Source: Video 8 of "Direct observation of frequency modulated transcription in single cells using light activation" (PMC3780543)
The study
The authors put a reporter gene controlled by the ecdysone receptor into human U2-OS cells and film its transcription in single living cells, to test how the availability of the steroid ligand (ponasterone A) relates to the gene's activity over time.

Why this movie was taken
It is an uncaging experiment. Cells were kept overnight in 100 µM DMNB-ponasterone A, a caged ligand that UV light converts to the active form, then rinsed. Only the central cell's nucleus was irradiated at time 0 (40 UV laser pulses, 100 Hz); its neighbours were not. MS2-YFP (grey, green in the final image) is always expressed and is nuclear; it binds stem loops in the reporter RNA, so RNA gathered at the gene would show as a spot. The reporter's protein, CFP targeted to peroxisomes (blue), was imaged only at the end. Each frame is a maximum projection of 28 z-steps 0.5 µm apart, every 15 min, for about 8 h at 37°C. Clock in minutes; scale bar 8 µm.

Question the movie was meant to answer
Does a light pulse on one cell change reporter gene activity in that cell or in its neighbours, and if so when and for how long?

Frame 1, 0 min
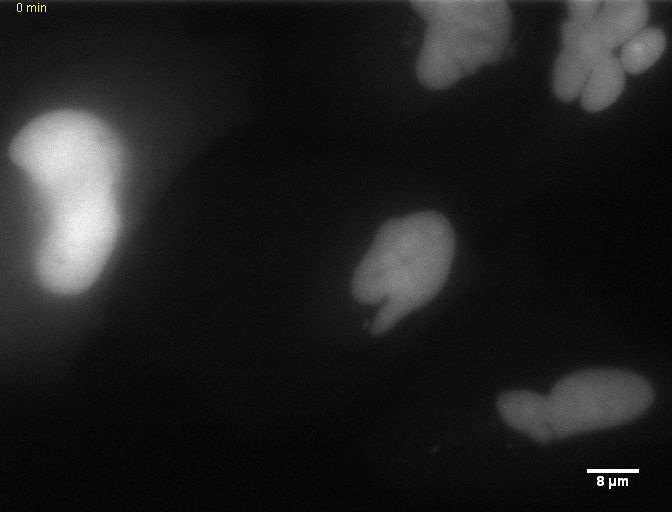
Each of these human U2-OS cells carries a reporter gene that is switched on by the ecdysone receptor, an insect steroid receptor whose natural hormone human cells do not make. When ponasterone A binds, the receptor (in other work, paired with RXR) recruits coactivators and the transcription machinery to its target promoter. The reporter RNA folds into stem loops that MS2-YFP binds, so active transcription would concentrate this coat protein into a spot at the gene. CFP in peroxisomes should appear later, after export and translation.

The DMNB cage is meant to keep the preloaded steroid from activating the receptor until UV removes it. Pulsing only the central nucleus asks whether a brief local release of ligand can start transcription, and how long that lasts. Freed ponasterone A is small and lipophilic, so it could probably leave the cell and become diluted, or reach the neighbours.

At time 0 the reporter appears silent or below detection: MS2-YFP fills the nuclei diffusely, with no convincing transcription spot in the central cell or its neighbours. The far brighter neighbour probably just expresses more coat protein, which could hide a weak spot. Several nuclei are deeply lobed, including the target, but this precedes any transcriptional response and says nothing about gene activity.

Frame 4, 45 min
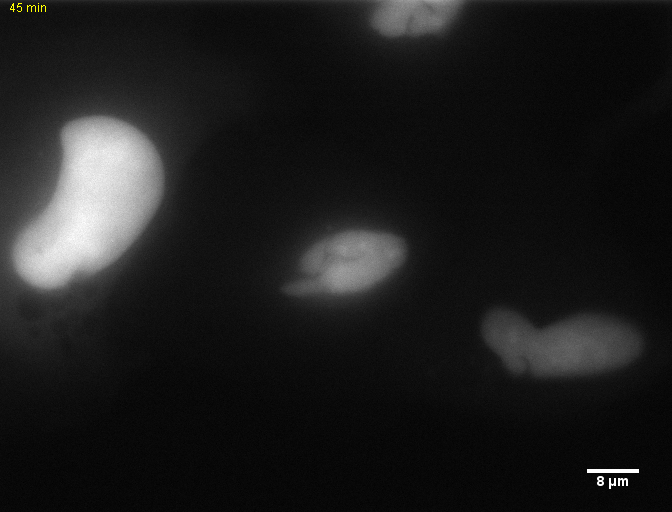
No transcription site has become detectable in the irradiated cell 45 minutes after uncaging: its MS2-YFP remains diffuse, and the uneven texture now visible follows nuclear folds rather than forming a compact spot. The neighbours show no convincing spot either. This silence does not yet mean uncaging failed. Freed ponasterone A must still bind receptor, and the promoter must recruit coactivators and polymerase before enough stem-loop RNA gathers to stand out from free coat protein; a weak or brief burst between frames could also be missed.

What did change is the target nucleus's shape. It holds its outline fairly well through 30 minutes, then becomes smaller in projection, brighter and creased by 45. The cell has probably contracted or partly rounded, thickening its nucleus and raising the signal without new MS2-YFP. UV stress is possible, but an unirradiated neighbour's nucleus also looks more creased, so ordinary motility could explain it.

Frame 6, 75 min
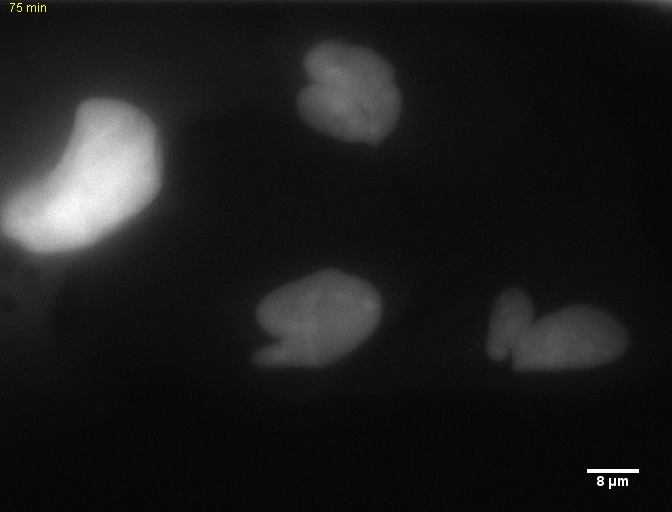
The irradiated cell's reporter is still silent or below detection at 75 minutes. A patch of MS2-YFP stands out near the nuclear edge opposite the cleft, but it is soft and about 1.7 µm across, too broad for RNA collected on one gene, which should look nearly point-like. A similar patch was already there at 45 minutes, so it is probably a fold, a thicker part of the nucleus or a nuclear body holding coat protein, and not new transcription. Silence at this stage is still compatible with working ligand: receptor must bind it, the promoter must open, and enough stem-loop RNA must gather to stand out. No neighbour shows a convincing spot.

The target nucleus has also broadened from about 134 to 218 µm² in projection since 45 minutes, smoothed and dimmed, probably because the cell respread and its nucleus flattened. This recovery argues against lasting UV injury. The unirradiated neighbour that migrated into view changes in much the same way, which favours ordinary motility.

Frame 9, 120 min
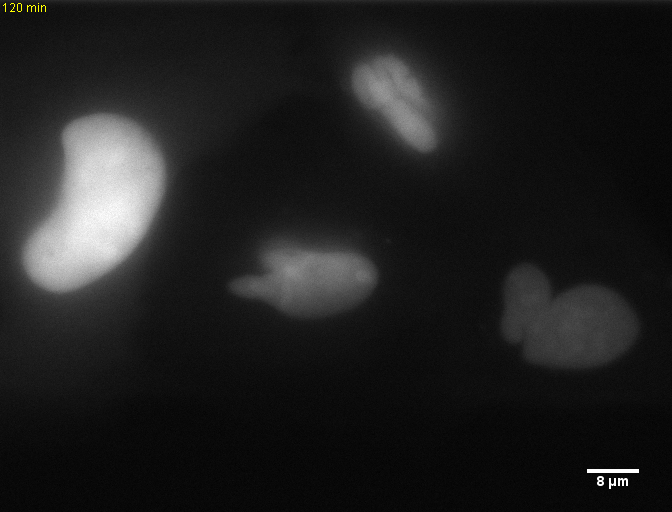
The irradiated cell still gives no secure sign of transcription at 120 minutes. The MS2-YFP patch near the nuclear end opposite the cleft is present at 90, 105 and 120 minutes and travels with the nucleus, but it stays 1.7–1.9 µm wide and never sharpens into a point. Moving with the chromatin does not by itself make it a gene, because a nuclear body or stable infolding of the envelope would move in the same way. A second bright region near the base of the cleft at 120 minutes is broad too, and appears as the nucleus narrows, so thickness probably explains it. Broad bright regions like these could also hide a weak site. Two hours without a clear spot suggests that the promoter fires rarely, that too few polymerases have loaded to be seen, or that little ligand was freed.

The neighbours show no convincing spot either, though the brightest nucleus could hide a weak one. The upper neighbour's nucleus has become compact, bright and deeply furrowed without irradiation, again pointing to cell-shape change, not UV damage.

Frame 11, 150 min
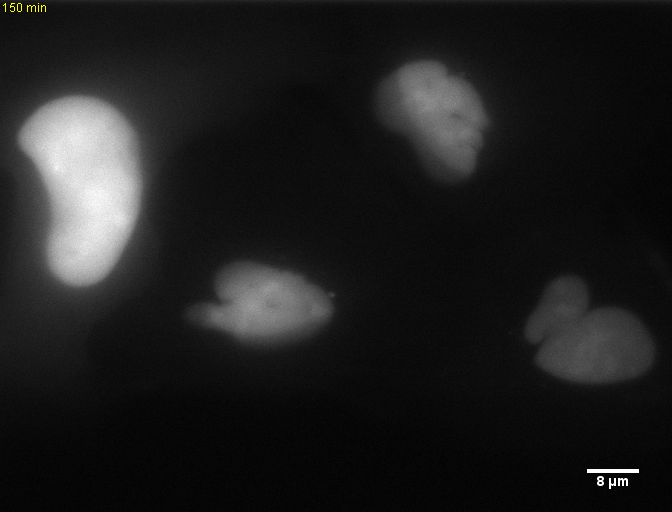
The irradiated cell may give its first, very uncertain hint of transcription at 135 minutes. A faint MS2-YFP point stands just inside the base of the cleft, barely above the surrounding texture. It cannot be found at 150 minutes, when the nucleus shrinks in projection from about 209 to 164 µm², thickens and brightens, so either a few RNAs came and went or the thicker nucleus now hides them. The broad patch at the opposite end remains at both times with much the same width, as expected of a lasting nuclear structure. A tiny bright particle beside that end lies outside the nucleus, so it cannot be the transcription site; its identity is unknown.

The brightest neighbour shows a small bright point near its concave edge at 150 minutes. This could be a first sign of transcription without direct irradiation, perhaps from ligand that spread or leaked, but a fold or aggregate is equally possible until it persists. The upper neighbour has respread, its nucleus broadening while staying wrinkled, and neither it nor the dim bilobed nucleus shows a convincing site.

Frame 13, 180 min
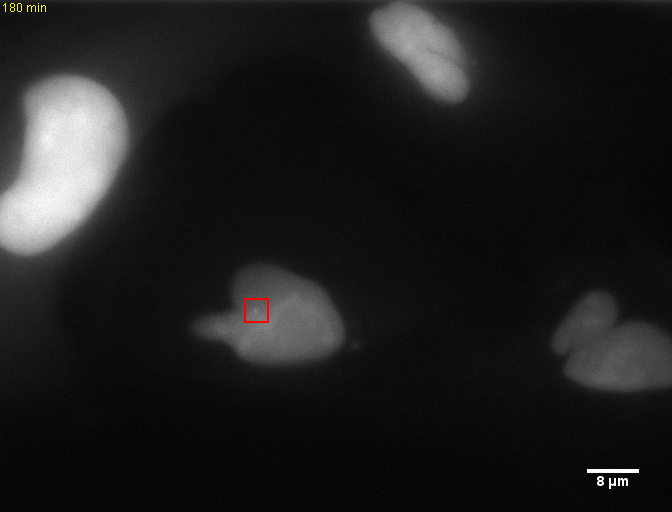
The irradiated cell now has its reporter switched on, with the first secure sign at 165 minutes. A compact MS2-YFP spot, which the authors box, lies inside the nucleus near the base of the cleft. It is only about 0.6 µm wide, close to the smallest object this imaging can show, and by 180 minutes it is the sharpest and strongest point in the nucleus. Stem-loop RNA is therefore probably collecting at the gene, and more of it at 180 than at 165, but the site remains weak against the free coat protein. It sits close to the faint point suspected at 135 minutes, so a slightly earlier start is possible; the nucleus also flattened and dimmed between 150 and 165, which would have made a hidden site easier to see.

At the estrogen-responsive GREB1 gene, mean inactive times are under 20 minutes at saturating hormone but hours at low dose, and single cells vary widely [PMC5825209]. The long lag here could likewise mean that ligand binding makes firing possible while the promoter's rare, random activation sets when it happens.

In the brightest, unirradiated neighbour, the point near the concave edge persists through 180 minutes, though blurred. It could be a transcription site or an aggregate. The other neighbours show none.

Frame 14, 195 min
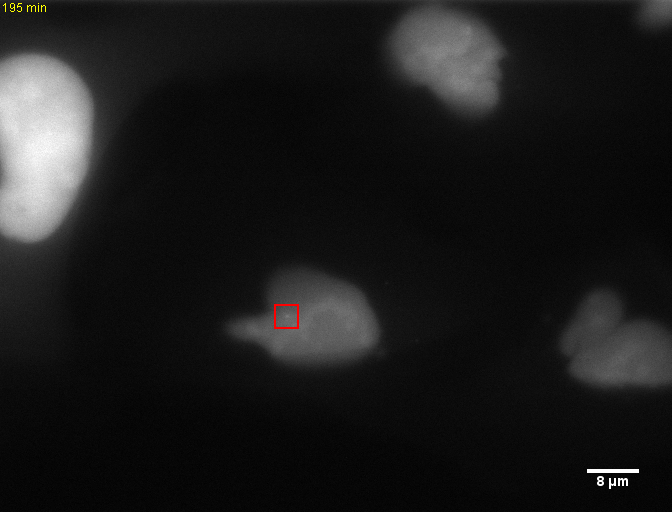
The irradiated cell is still transcribing its reporter, now in a third consecutive frame. Its small MS2-YFP spot remains at the base of the cleft although the nucleus has moved about 5 µm, as expected of a gene carried along with its chromatin. How long one RNA stays at its gene depends on the gene: at the human GREB1 locus it is about 30 minutes [PMC5825209], and a short reporter would probably release its RNA sooner. A site detectable from 165 to 195 minutes therefore probably needs repeated polymerase initiation, but slow release of RNAs from one early burst cannot be ruled out, nor can pauses between frames. The spot has not brightened since 180 minutes, so output seems low and steady.

The brightest neighbour no longer shows a compact point near its concave edge, only broad uneven patches, which weakens the case for transcription there. That edge now lies partly outside the view, so a weak site could be missed. The upper neighbour's nucleus has broadened and become more notched, probably as that cell moves, without a convincing site; the bilobed nucleus shows none either.

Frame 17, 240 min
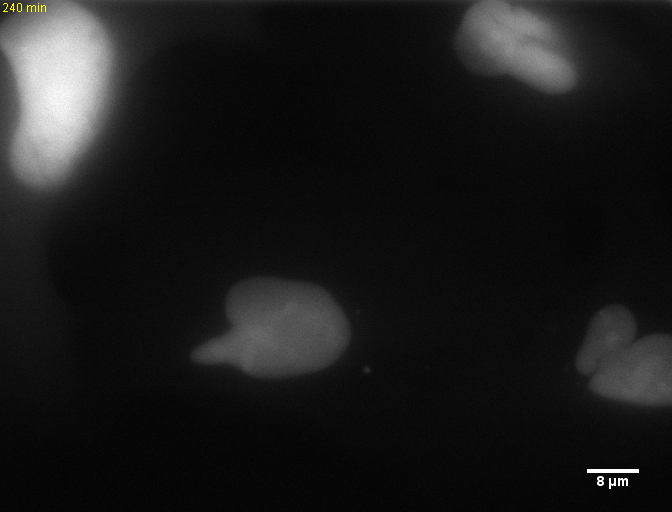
The irradiated cell's reporter has probably switched off after about an hour of weak transcription. Its MS2-YFP spot stays at the base of the cleft at 210 minutes, is barely detectable at 225, and is gone at 240, when the authors no longer box it. The nuclear outline is sharper at 240 than before, so defocus is an unlikely cause. The faint, broader patch nearer the nuclear centre is more likely a fold than the gene.

Nascent RNAs probably finished and left the gene without new polymerases replacing them. A single pulse frees a limited amount of ligand, so escape from the cell and loss from the receptor could end the response. The promoter could also have paused at random with ligand still present; renewed firing would favour that.

The brightest neighbour shows a tiny point at 210 minutes that does not persist, so it is not convincing transcription. The other unirradiated cells show no site while their nuclei move and refold.

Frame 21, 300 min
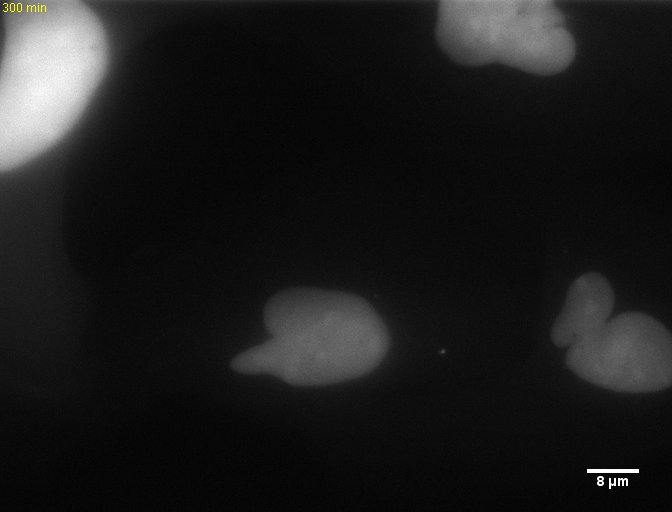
The irradiated cell's reporter gives perhaps one last, weak flicker and then falls silent. At 255 minutes a faint MS2-YFP concentration is back at the base of the cleft, about where the spot sat at 225 and of similar weakness, though merging with broader brightness beside it and not boxed by the authors. It could be a final few RNAs after the dip at 240. From 270 to 300 minutes nothing there rises above the nuclear texture. Freed ligand falling too low to keep receptor engaged would fit, but so would a random promoter off-period: in a companion movie of this study, a cell given free ponasterone A also fired for only about an hour, after some twelve hours of silence. A burst this short therefore does not prove that ligand ran out.

The cell still looks healthy, its lobed nucleus travelling steadily about 6 µm with little change of shape, so gross UV injury is an unlikely reason for the shutdown.

The brightest neighbour's nucleus loses its concave outline by 255 minutes, and the upper one's broadens and dims by 270, probably as these cells move and respread. Neither shows a convincing site. The bilobed nucleus has only weak, soft points, so caged ligand without UV still gives no clear activation.

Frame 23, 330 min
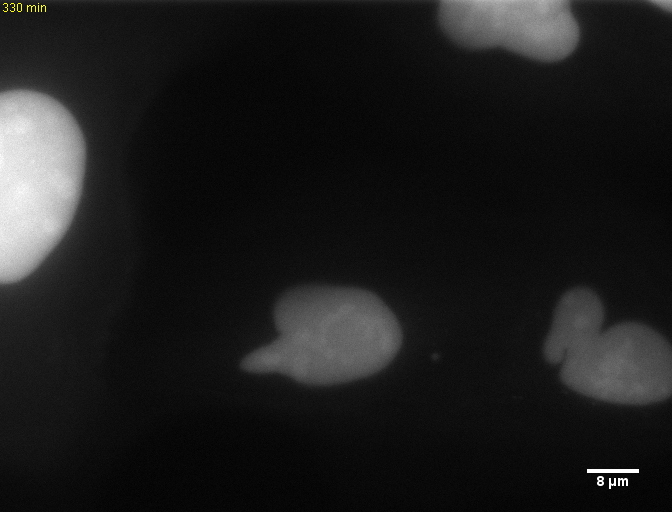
The irradiated cell's reporter remains silent through 330 minutes, about an hour and a quarter after the last faint hint of a spot. No MS2-YFP point returns at the base of the cleft. A faint arc of coat protein around a rounder, darker region probably outlines a nucleolus or fold; it is too extended to be a gene. Spent ligand and a long promoter off-period both remain possible.

The brightest neighbour shows its concave nucleus again at 315 minutes, so its earlier apparent loss was probably partly a matter of pose and cropping. By 330 that nucleus has moved roughly 15 µm while the other nuclei barely shift, so this is real movement, probably cytoskeletal forces repositioning it. Its several broad bright patches look like folds or uneven thickness, not one transcription site.

The bilobed nucleus has a soft patch in its smaller lobe at both 315 and 330 minutes. At about 1.3–1.7 µm it is roughly twice as wide as the irradiated cell's spot was, so a nuclear body or fold is more likely than a gene, though low activity cannot be excluded.

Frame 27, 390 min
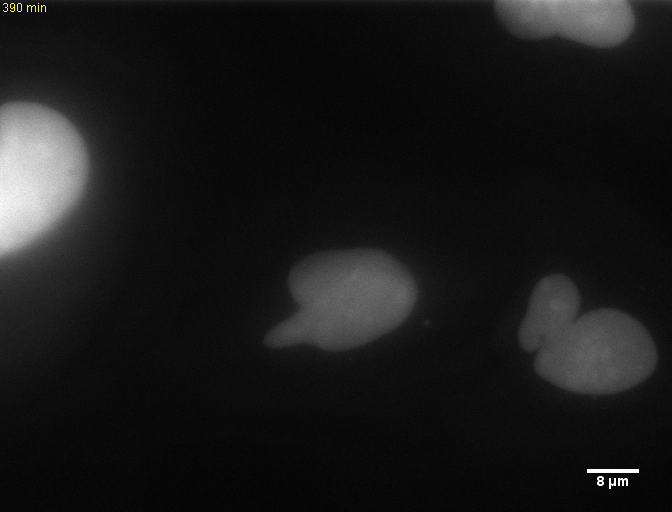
The irradiated cell's reporter stays silent, now for over two hours since the last faint hint of a spot, about twice as long as it was visibly active. No MS2-YFP spot returns at the base of the cleft through 390 minutes, although the nucleus keeps its lobed shape while travelling roughly 6–7 µm. A ligand pulse that has run out would explain this, but promoter off-periods of hours occur at other hormone-driven genes, averaging about three hours at low estrogen for GREB1 [PMC5825209], so one cell cannot decide.

The bilobed neighbour keeps a concentration in its smaller lobe through this whole interval, still there at 390 and moving with the lobe. It stays about 1.2 µm wide or more and similar in strength, with another soft patch near the lobe's tip. Such a steady, broad feature is better explained by a nuclear body that accumulates coat protein, or a fold, than by bursts at one gene.

The brightest neighbour's patches fade or rearrange as its nucleus turns and briefly shows its notch at 375, supporting folds over a gene. The upper nucleus smooths its furrows as it moves, with no convincing site.

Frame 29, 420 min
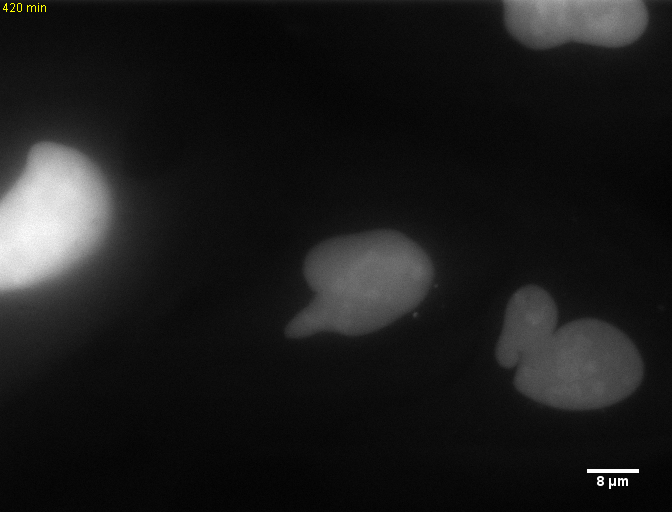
The irradiated cell's reporter stays off, nearly three hours after the last faint hint of a spot. No compact MS2-YFP spot returns at the base of the cleft, although the nucleus keeps its shape while travelling about 4 µm. Ligand loss and a long promoter off-period both still fit. Two tiny particles sit just outside the nuclear edge opposite the side lobe, at 405 and more clearly at 420 minutes; at least one similar particle has kept close to this nucleus over the past hour. They cannot be the gene, and are probably cytoplasmic coat-protein aggregates or autofluorescent vesicles; nothing here shows that they carry reporter RNA. Since they drift near the nucleus, one passing over or under it could mimic a transcription site.

The bilobed neighbour's case for transcription stays weak. The concentration in its smaller lobe persists but is diffuse at 420 minutes, and similar soft patches are now clear in the larger lobe. Folds or nuclear structures that gather coat protein explain several such patches better than one active gene.

The brightest neighbour's nucleus moves about 7 µm and exposes its concave edge again, with no point there. The upper nucleus shows banded furrows again, so its smoothing was temporary, and no convincing site.

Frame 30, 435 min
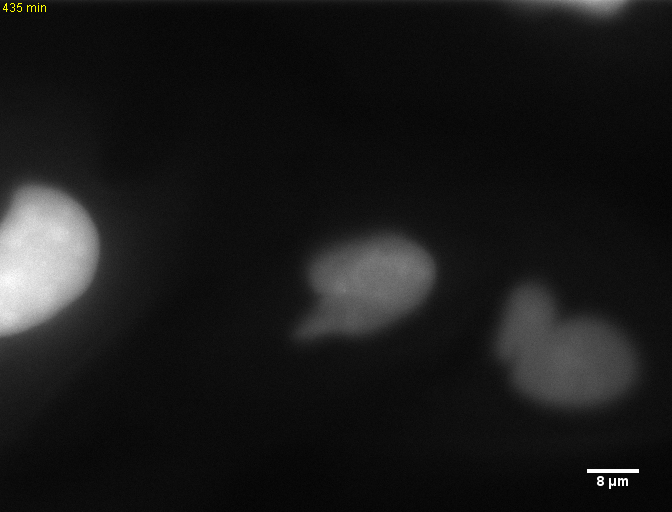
The irradiated cell's reporter has probably begun to fire again. A small MS2-YFP point, about 0.7 µm wide, appears inside the nucleus near the base of the cleft and is clearly the strongest point in it. Once the nucleus's rotation is allowed for, it lies within about half a micrometre of where the earlier spot sat, and it comes after roughly three hours without one. That match in place and size favours the gene over a chance particle, although the authors do not box it and a particle lying over or under the nucleus, like those just outside it at 420 minutes, would look similar in projection. It still needs to persist. If it is the gene, the receptor must hold, or have regained, some ligand, and the long silence was at least partly a random promoter off-period instead of a fully spent pulse.

The bilobed neighbour's patches fade together as its nucleus softens, probably through defocus, so its activity cannot be judged here. The brightest neighbour's nucleus travels about 7 µm and shows only broad patches. The upper nucleus has almost left the view as that cell moves away.

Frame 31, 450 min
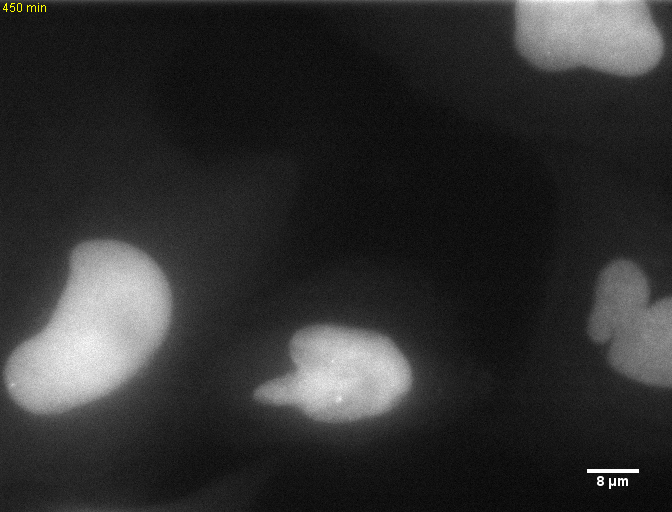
The 435-minute point cannot be confirmed here. At its place near the base of the cleft, MS2-YFP shows no spot at 450 minutes. Two other points appear: a very faint one about 2.4 µm further into the nucleus, and a brighter one near the opposite margin, about 6 µm from it. The brighter one is roughly 0.9 µm wide, a little broader than the earlier transcription spot and more like the particles that lay just outside this nucleus at 420 minutes, so it is probably one of these passing over or under the nucleus. Neither is good evidence of transcription, and the authors box neither. Tiny points near the tip of the brightest neighbour and in the upper nucleus, both unirradiated, are probably of the same kind, although low activity from leaked ligand is possible.

This frame may not follow directly from the last. The irradiated nucleus has moved about 15 µm and turned by about 20°, against at most 8 µm in any earlier step, and its distance vector to the bilobed neighbour changes by 25 µm, twice the largest change before, so stage drift cannot be the cause. All nuclei and the background are also about twice as bright, which is not new MS2-YFP. Either the cells were disturbed or the picture comes from another time or setting.

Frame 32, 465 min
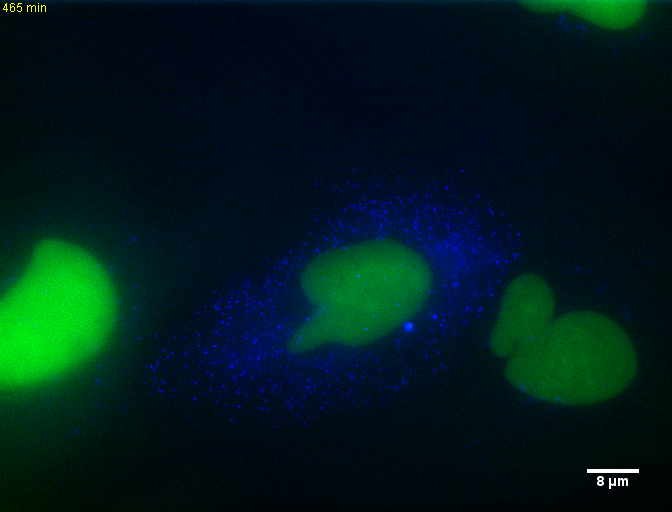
The irradiated cell has turned its transcription into protein. Peroxisomes carrying CFP, the reporter's product, fill its spread cytoplasm, while its neighbours show only sparse, faint puncta that could be slight leaky expression or autofluorescence. This independently supports the 165–225 minute spot as real gene activity whose RNA was exported, translated and imported into peroxisomes. Probably each RNA was translated many times and the stable CFP accumulated, so a weak burst lasting about an hour left a strong record. The contrast also makes transcription a less likely explanation for the patches and points in the neighbours, though we do not know that each neighbour could respond.

A weak MS2-YFP point is again the strongest in this nucleus at the base of the cleft, as at 435 minutes and without a CFP body at the same place, so low renewed firing is likely, though the image is noisy. The cells are back in nearly their 435-minute arrangement, so the displaced 450-minute picture probably does not belong between these two. Any RNA made this late has had little time to yield CFP.

Two larger bodies just outside the nucleus shine in both the CFP and YFP channels at the same places. They are probably autofluorescent vesicles such as lysosomes, which explains particles that could be mistaken for RNA. CFP was imaged only once, so it cannot date its own synthesis or exclude some present before the pulse.

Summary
Ponasterone A lets the ecdysone receptor switch on the reporter. MS2-YFP then gathers on stem-loop RNA at the active gene, and exported RNA is translated into CFP that enters peroxisomes. UV uncaging in one nucleus at time 0 tests whether a brief local ligand supply is enough.

The irradiated cell showed no secure response for over two hours; a broad patch at one nuclear end was a lasting nuclear feature, not a gene, and a faint point at 135 minutes is uncertain. A compact transcription spot, about 0.6 µm wide, appeared at the cleft base at 165 minutes, was strongest at 180–195, weak at 225 and gone at 240, with perhaps a last flicker at 255. The gene then stayed silent from 270 to 420 minutes. A weak point at the same place in the nucleus at 435 and 465 minutes suggests renewed firing. At 465 minutes, CFP-labelled peroxisomes filled this cell but were sparse or faint in its neighbours, so the RNA was probably exported and translated. All the cells kept moving, and the target showed no gross UV injury.

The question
Yes, for the irradiated cell: the pulse was followed by a weak period of transcription, from about 165 to 225 minutes, off by 240 apart from a possible flicker at 255, and probably by weak refiring at 435 and 465. CFP supports the activity independently. The neighbours showed no convincing, lasting site and little CFP, so any effect on them was below detection.

The answer is partial. The first burst and the difference between cells are fairly clear, but this is one irradiated cell, without a UV-only control, a CFP image before the pulse, or proof that the neighbours could respond. The cause of shutdown is open. Ligand may have been lost, but a cell given free ligand in a companion movie also fired for only about an hour, and apparent refiring here favours random promoter pauses with some ligand remaining. The 450-minute picture cannot help, because its cells are displaced by far more than in any other step and are back by 465; it is probably out of sequence or from another setting.

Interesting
1. The gene took about 165 minutes to show a secure spot, and seems to pause for about three hours before firing again. Slow, random promoter activation could explain both (fairly likely): in the companion movie with free ligand the first spot came only after about 12 hours, and estrogen-driven GREB1 pauses lengthen from about half an hour to three hours as hormone falls [PMC5825209]. Uncage many cells, image every minute, and compare lags and pauses with those in steady free ligand.

2. Two larger bodies beside the irradiated nucleus at 465 minutes shine in the CFP and YFP channels at the same places, unlike ordinary CFP peroxisomes, and resemble particles seen there at 420. They are probably autofluorescent lysosomes; such granules have broad emission in other cells [PMC8973892]. They would explain some false MS2 points. Image both channels throughout, with lysosome and peroxisome markers and cells lacking the reporter.

3. Several nuclei are deeply lobed, and the target keeps its narrow lobe through hours of travel. Faulty earlier divisions or an altered lamina could cause this, while cytoskeletal forces may maintain it. The persistence is clear, the cause a guess. Follow cells through mitosis, stain lamins, and perturb actin or microtubules.

